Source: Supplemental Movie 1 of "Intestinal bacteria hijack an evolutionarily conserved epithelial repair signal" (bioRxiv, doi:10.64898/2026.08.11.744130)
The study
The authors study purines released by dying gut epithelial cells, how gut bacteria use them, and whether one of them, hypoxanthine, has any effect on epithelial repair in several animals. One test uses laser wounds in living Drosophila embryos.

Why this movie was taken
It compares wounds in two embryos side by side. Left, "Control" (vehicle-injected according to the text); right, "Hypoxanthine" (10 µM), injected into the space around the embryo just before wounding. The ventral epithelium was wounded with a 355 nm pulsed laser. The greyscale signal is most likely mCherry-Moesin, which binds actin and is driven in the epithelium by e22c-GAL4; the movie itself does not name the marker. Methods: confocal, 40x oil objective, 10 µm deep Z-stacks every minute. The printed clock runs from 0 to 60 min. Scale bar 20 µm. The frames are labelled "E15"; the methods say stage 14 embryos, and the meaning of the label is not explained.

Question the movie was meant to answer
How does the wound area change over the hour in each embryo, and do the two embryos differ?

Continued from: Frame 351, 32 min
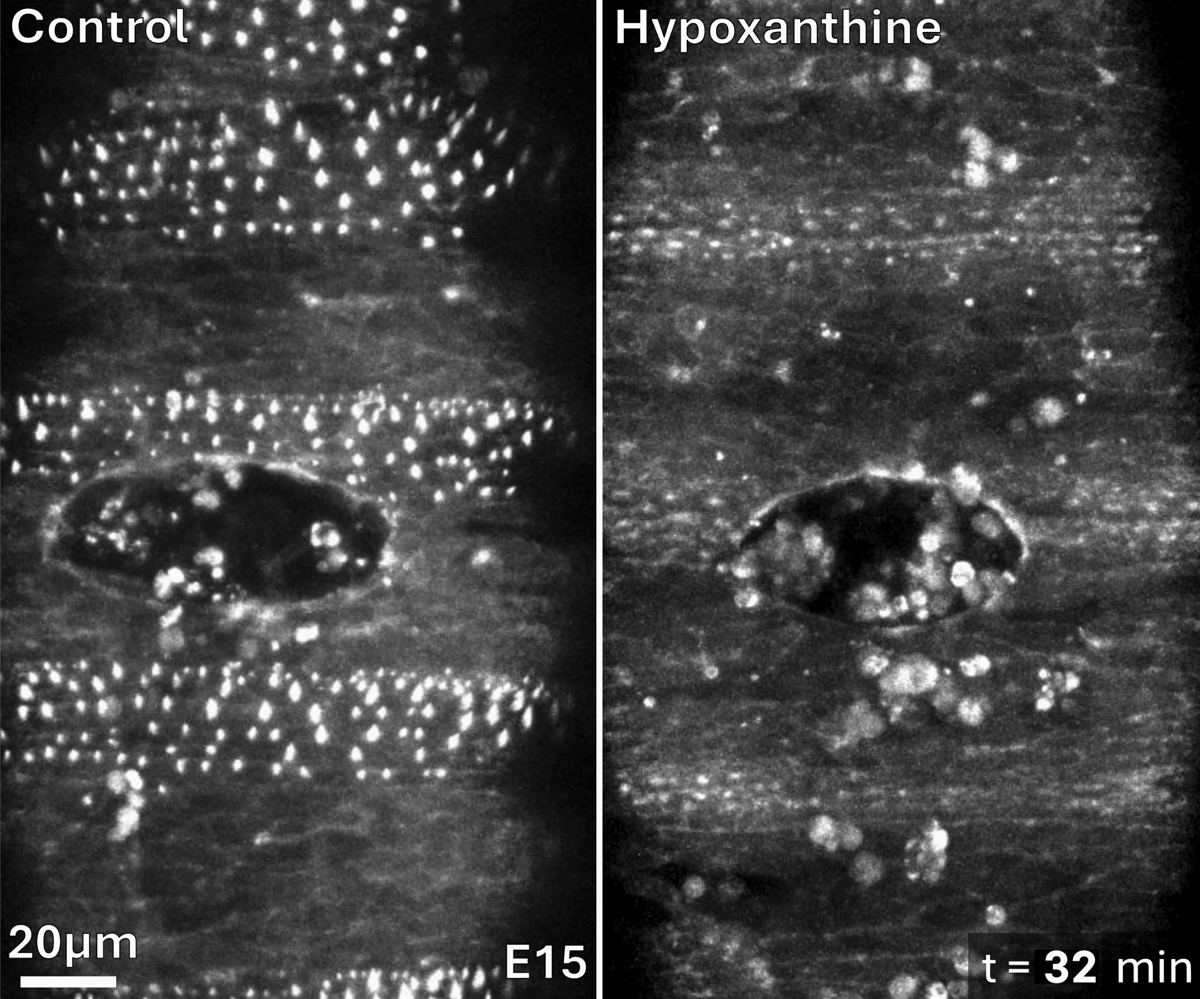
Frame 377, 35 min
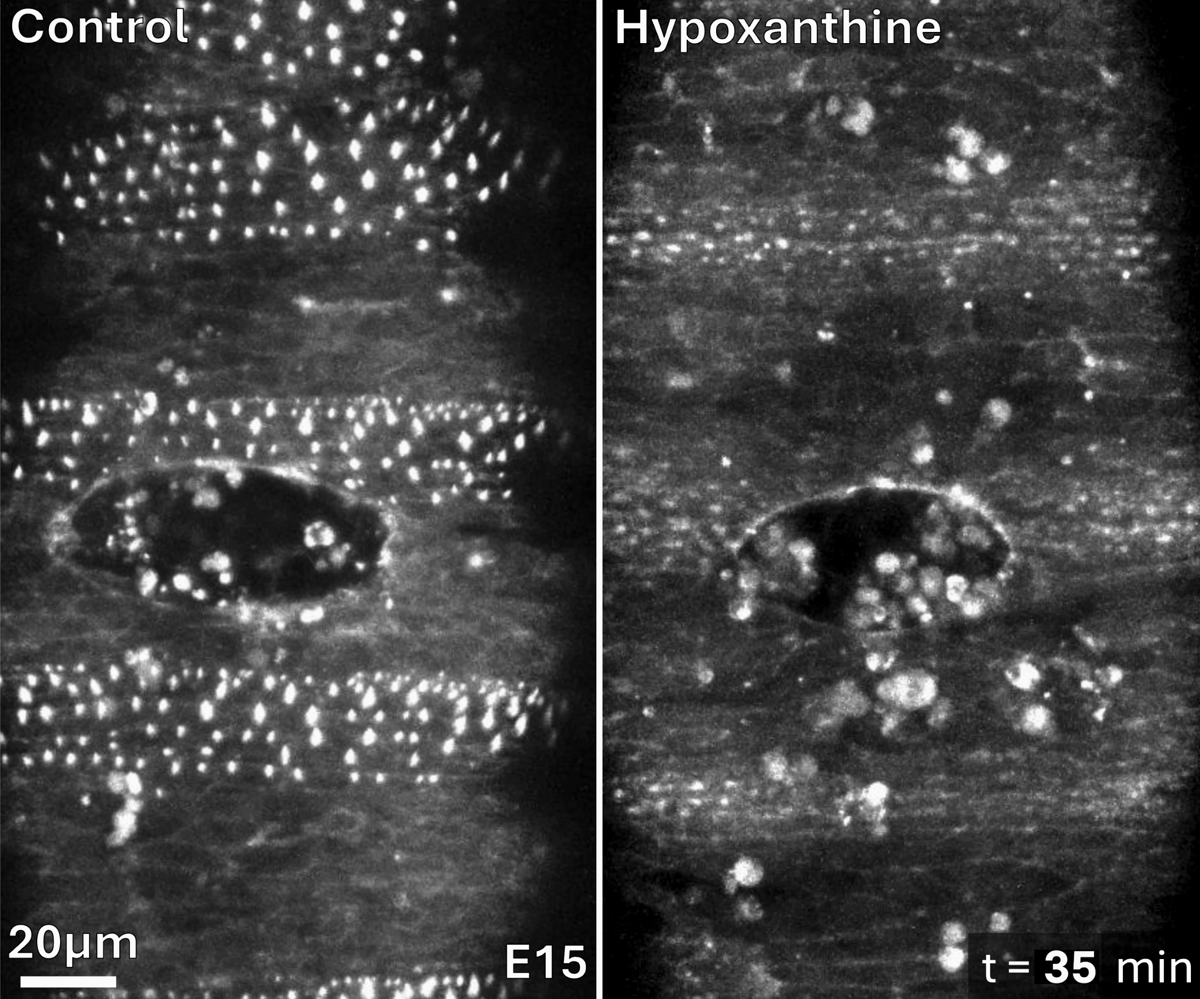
The hypoxanthine embryo's epidermis keeps drawing in, now mostly from its front margin and the corner that advanced earlier. Its wound shrinks from about 61 by 32 to 58 by 30 µm while the rear edge hardly moves. The front actin rim stays bright, so cable contraction still fits. A dark furrow becomes clearer beside the advancing corner; the surrounding sheet may be puckering there, or the old groove re-forming. Neither corner shows a fused seam. The control eases only to about 70 by 29 µm, so the hypoxanthine wound's recent lead is mainly in length, still from one pair.

Hemocytes disperse as well as gather. Behind the hypoxanthine wound, a pair and the speckled cell each travel about 16-17 µm, partly toward the wound, but two nearer cells jump some 10 µm sideways in the last minute. A small cell at the front rim is left about 4 µm ahead as the edge retreats past it. In the control, one cell reaches the rear rim while another group backs toward the denticle belt.

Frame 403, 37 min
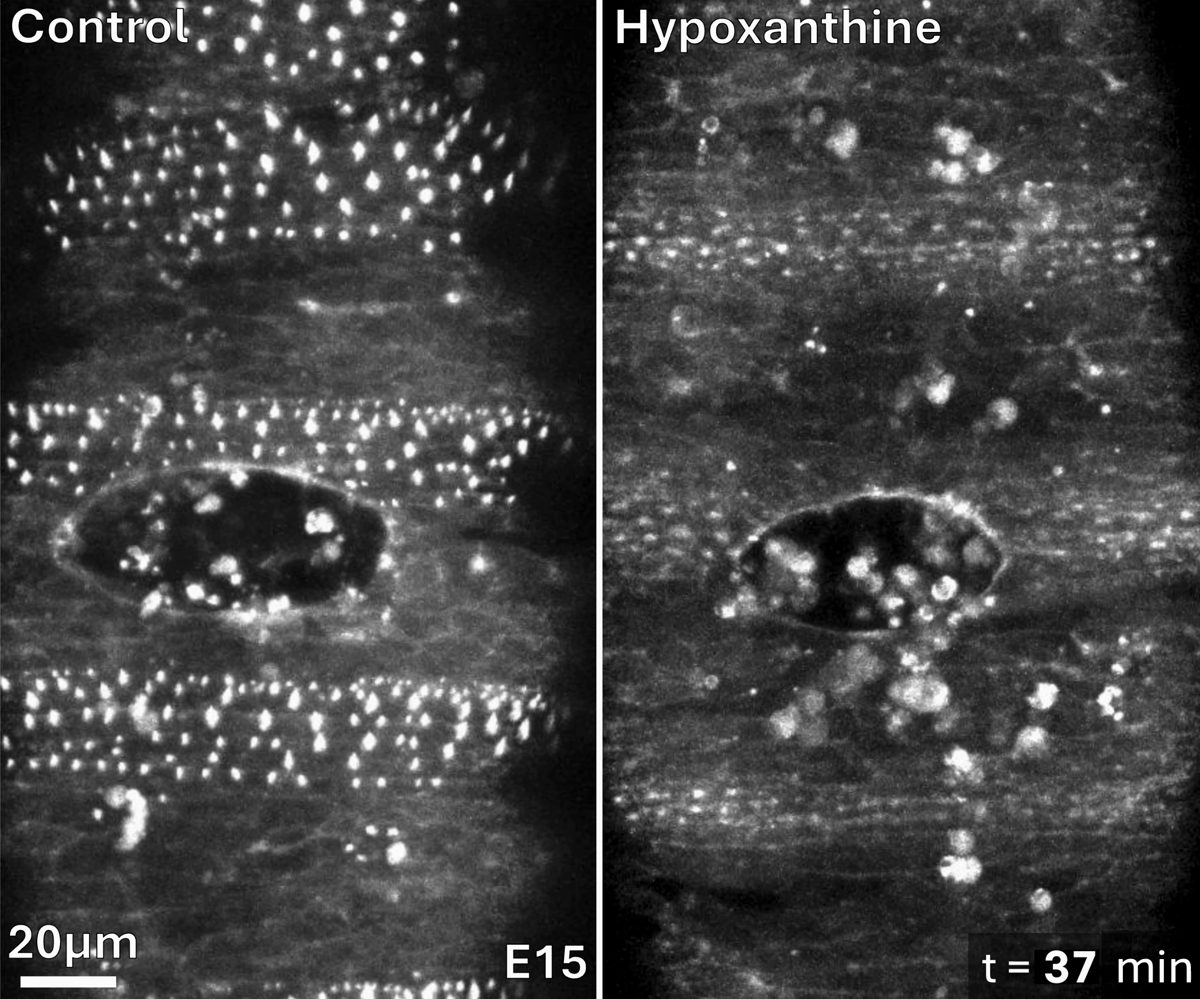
The hypoxanthine embryo's epidermis draws in only slightly, while the control sheet holds. The hypoxanthine wound shortens from about 58 to 55 µm and narrows to roughly 28 µm. Its actin rim thickens where the front edge meets the advancing corner, fitting a cable that bunches up as it shortens, or protrusions forming there, though no seam is visible. Both sheets drift slightly, so the front edge's apparent advance is partly whole-body movement. The control stays near 68-69 by 29-30 µm.

Hemocytes remain much faster than either sheet. Behind the hypoxanthine wound, a pair advances about 17 µm, mostly in one minute, and dimmer cells come 8-10 µm closer, while the speckled cell travels about 19 µm, mainly sideways. The small cell left ahead of the front rim is actually departing, now about 14 µm farther away. In the control, a group in the rear belt backs off about 10 µm. Hemocytes are therefore leaving as well as arriving while epidermal repair is incomplete.

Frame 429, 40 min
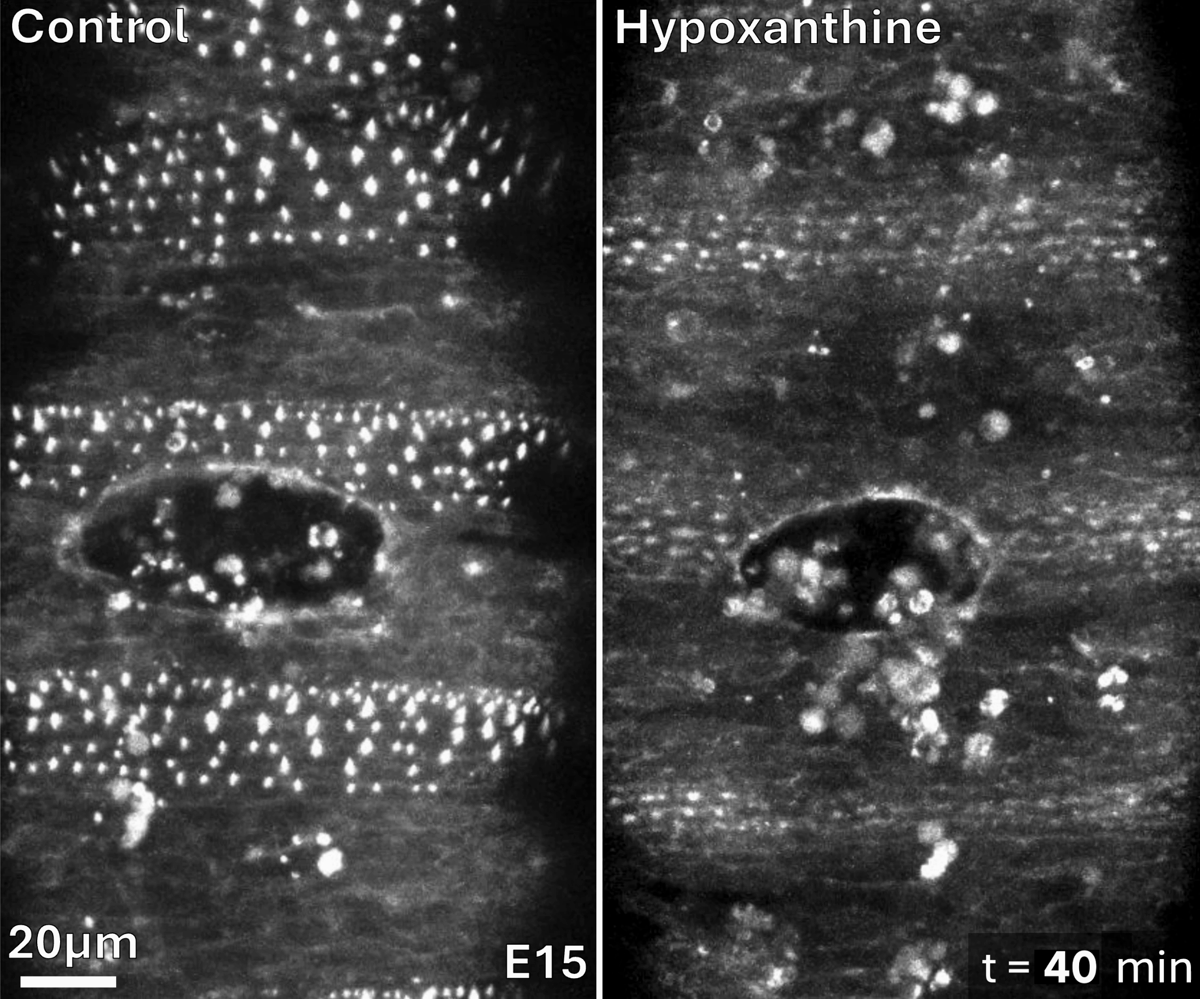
Both epidermal sheets take a small inward step, and the control now shortens about as much as the hypoxanthine embryo. Its wound goes from about 69 by 30 to 65-66 by 29 µm, mostly at the last step, as one corner moves in and its actin rim broadens. A cable bunching at the corner, or overlapping protrusions there, could do this, though no seam is visible. The hypoxanthine wound reaches about 53 by 28 µm, again mainly through its advancing corner.

The hypoxanthine embryo's rows of small puncta repeat about every 57 µm, like the control belts. They are probably early denticle precursors, supporting a younger embryo wounded within a belt, another reason for caution.

Behind that wound, hemocytes converge into a denser stream: one advances about 10 µm, while a neighbouring pair slides about 10 µm sideways to join it. Inside, cells separate into two groups. In the control, one cell crosses the front belt toward the wound, but a pair behind moves about 14 µm sideways.

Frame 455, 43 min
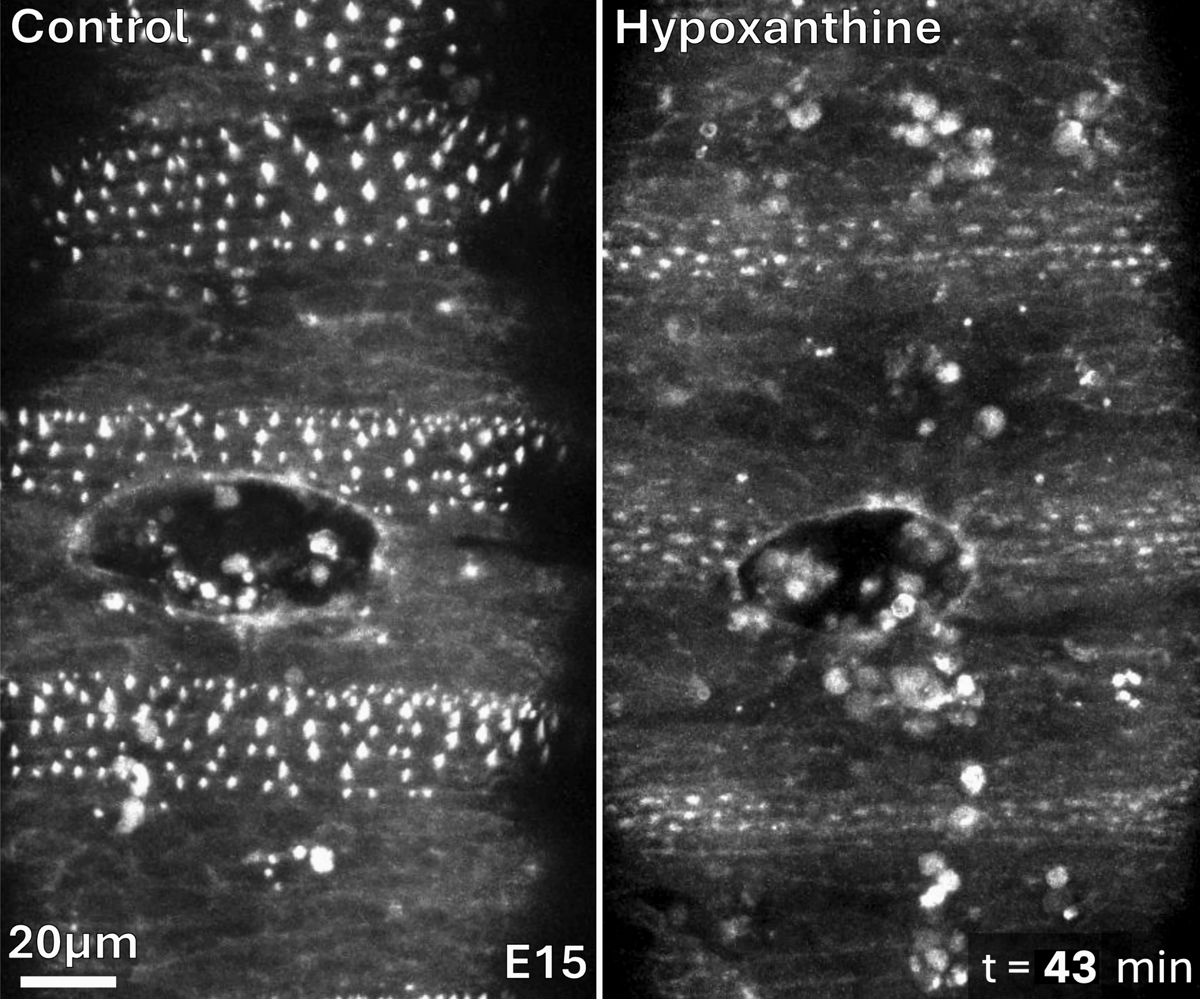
Both epidermal sheets draw in again by similar absolute amounts, so the hypoxanthine embryo gains little further lead here. Its wound shrinks from about 53 by 28 to 48-49 by 26 µm, mainly as the same corner advances after 42 min and the front margin moves slightly rearward. Actin stays thickest along that front arc and corner, consistent with continuing cable tension, and small tufts there may be protrusions. The control goes from about 65 by 29 to 61 by 27-28 µm, mostly at the last step. Neither shows a fused seam.

Behind the hypoxanthine wound, the probable hemocytes part ways. The nearer cluster compacts, one bright cell moving about 11 µm woundward, while two cells beside it retreat 14-16 µm, mostly in one step, and line up with others behind. Hemocytes elsewhere are known to travel along the ventral midline and repel one another on contact; either could explain this retreat. In the control, the rear cluster pushes about 5 µm into its denticle belt.

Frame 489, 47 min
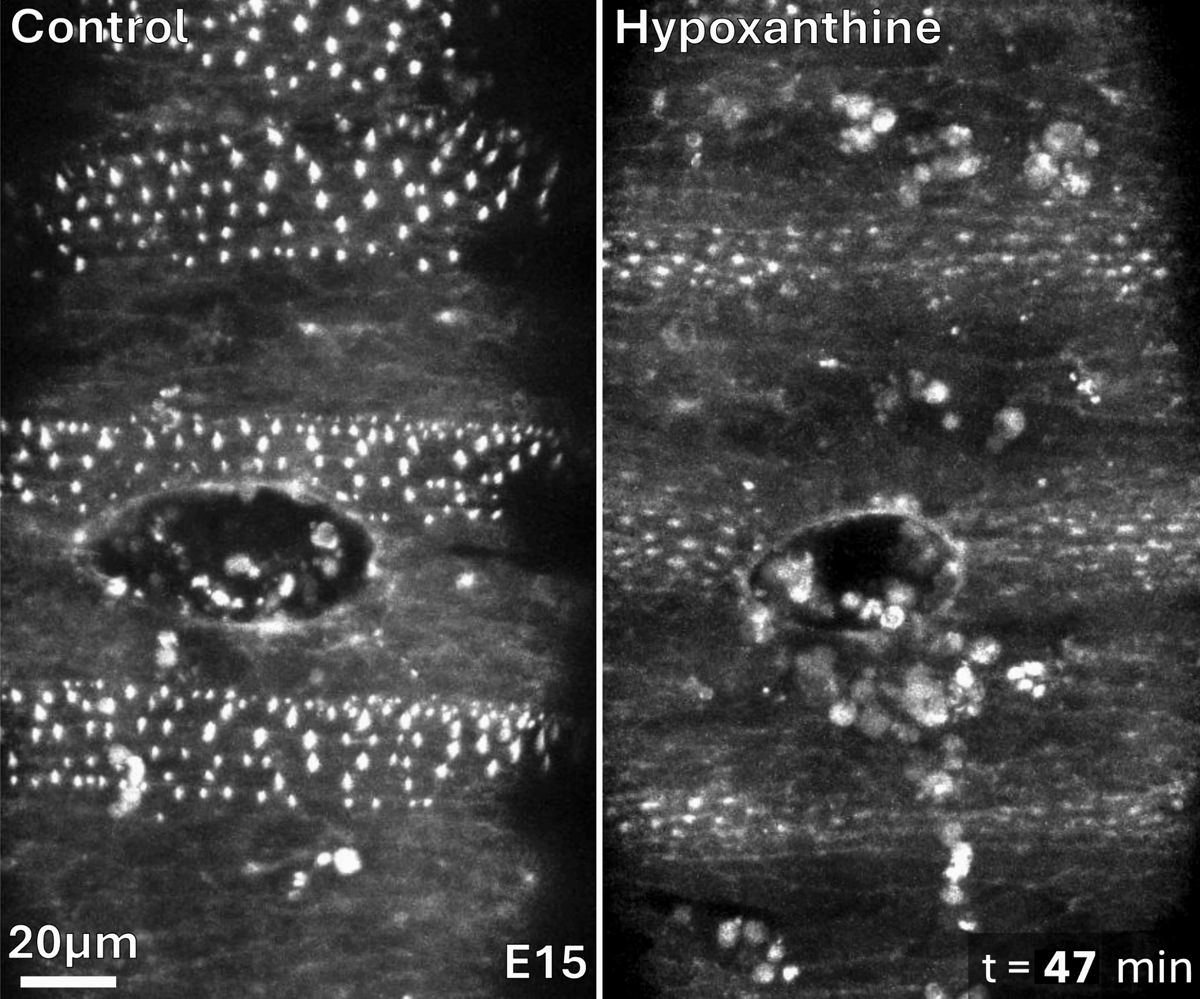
The hypoxanthine embryo's epidermis keeps drawing in, while the control sheet mostly drifts. The hypoxanthine wound shrinks from about 49 by 26 to 45 by 24 µm. Both corners now move inward by 2-2.5 µm, where one had led before, and an actin line re-emerges along the rear edge, consistent with tension around the whole rim. No fused seam is visible. The control wound shortens only from about 61-62 to 60 µm. Its front and rear edges shift together with the neighbouring denticle belts, so its width of about 28 µm is essentially unchanged.

Behind the hypoxanthine wound, a probable hemocyte carrying four or five bright vesicles approaches from the side, covering about 20 µm and nearly 9 µm of that in the last minute. Its vesicles travel together, supporting a single debris-laden cell. The two cells that had retreated come back about 6 µm, so their reversal was temporary. In the control, one cell leaves the rear belt and moves about 15 µm toward the wound.

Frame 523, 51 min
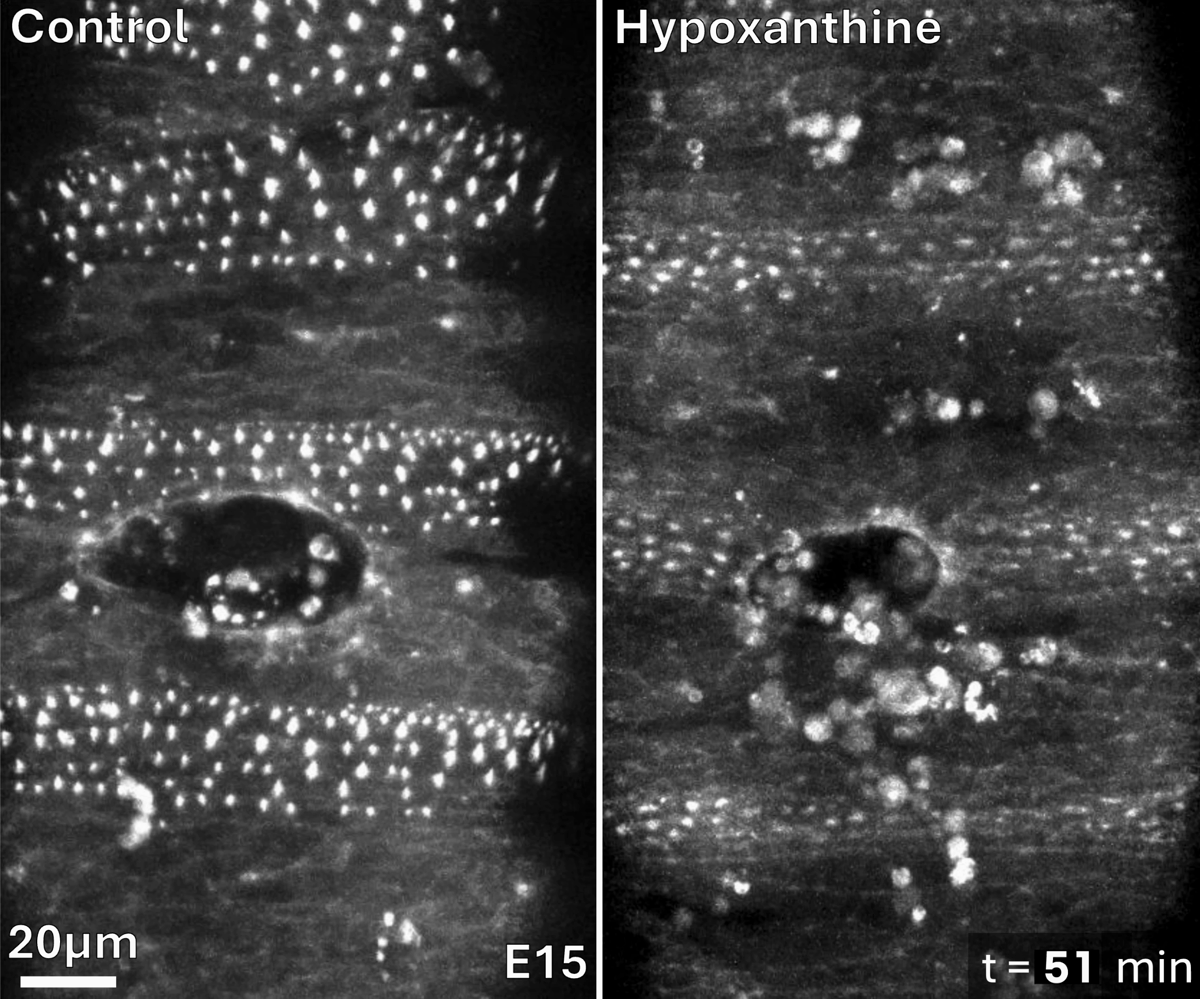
The hypoxanthine embryo's epidermis keeps closing mainly from the corner that has led before. Its wound shrinks from about 45 by 24 to 40 by 20 µm, and that corner accounts for most of the shortening while the other barely moves. The front edge advances rearward about 2-3 µm past nearly stationary denticle puncta, so this is more than body drift. Fine actin spikes fringe the front and leading corner, probably protrusions beside a contracting cable, but no fused seam is visible. The rear width is approximate because hemocytes crowd there.

The control narrows slightly, from about 60 by 28-29 to 57-58 by 27-28 µm, mostly at the last step. One corner tapers, while the wound and its belts drift rearward together.

Behind the hypoxanthine wound, the multi-vesicle hemocyte joins the cluster, moving about 10 µm, as a neighbour leaves sideways by about 12 µm, possibly after contact repulsion. In the control, one cell reaches the rear rim, but another beyond the belt retreats about 18 µm.

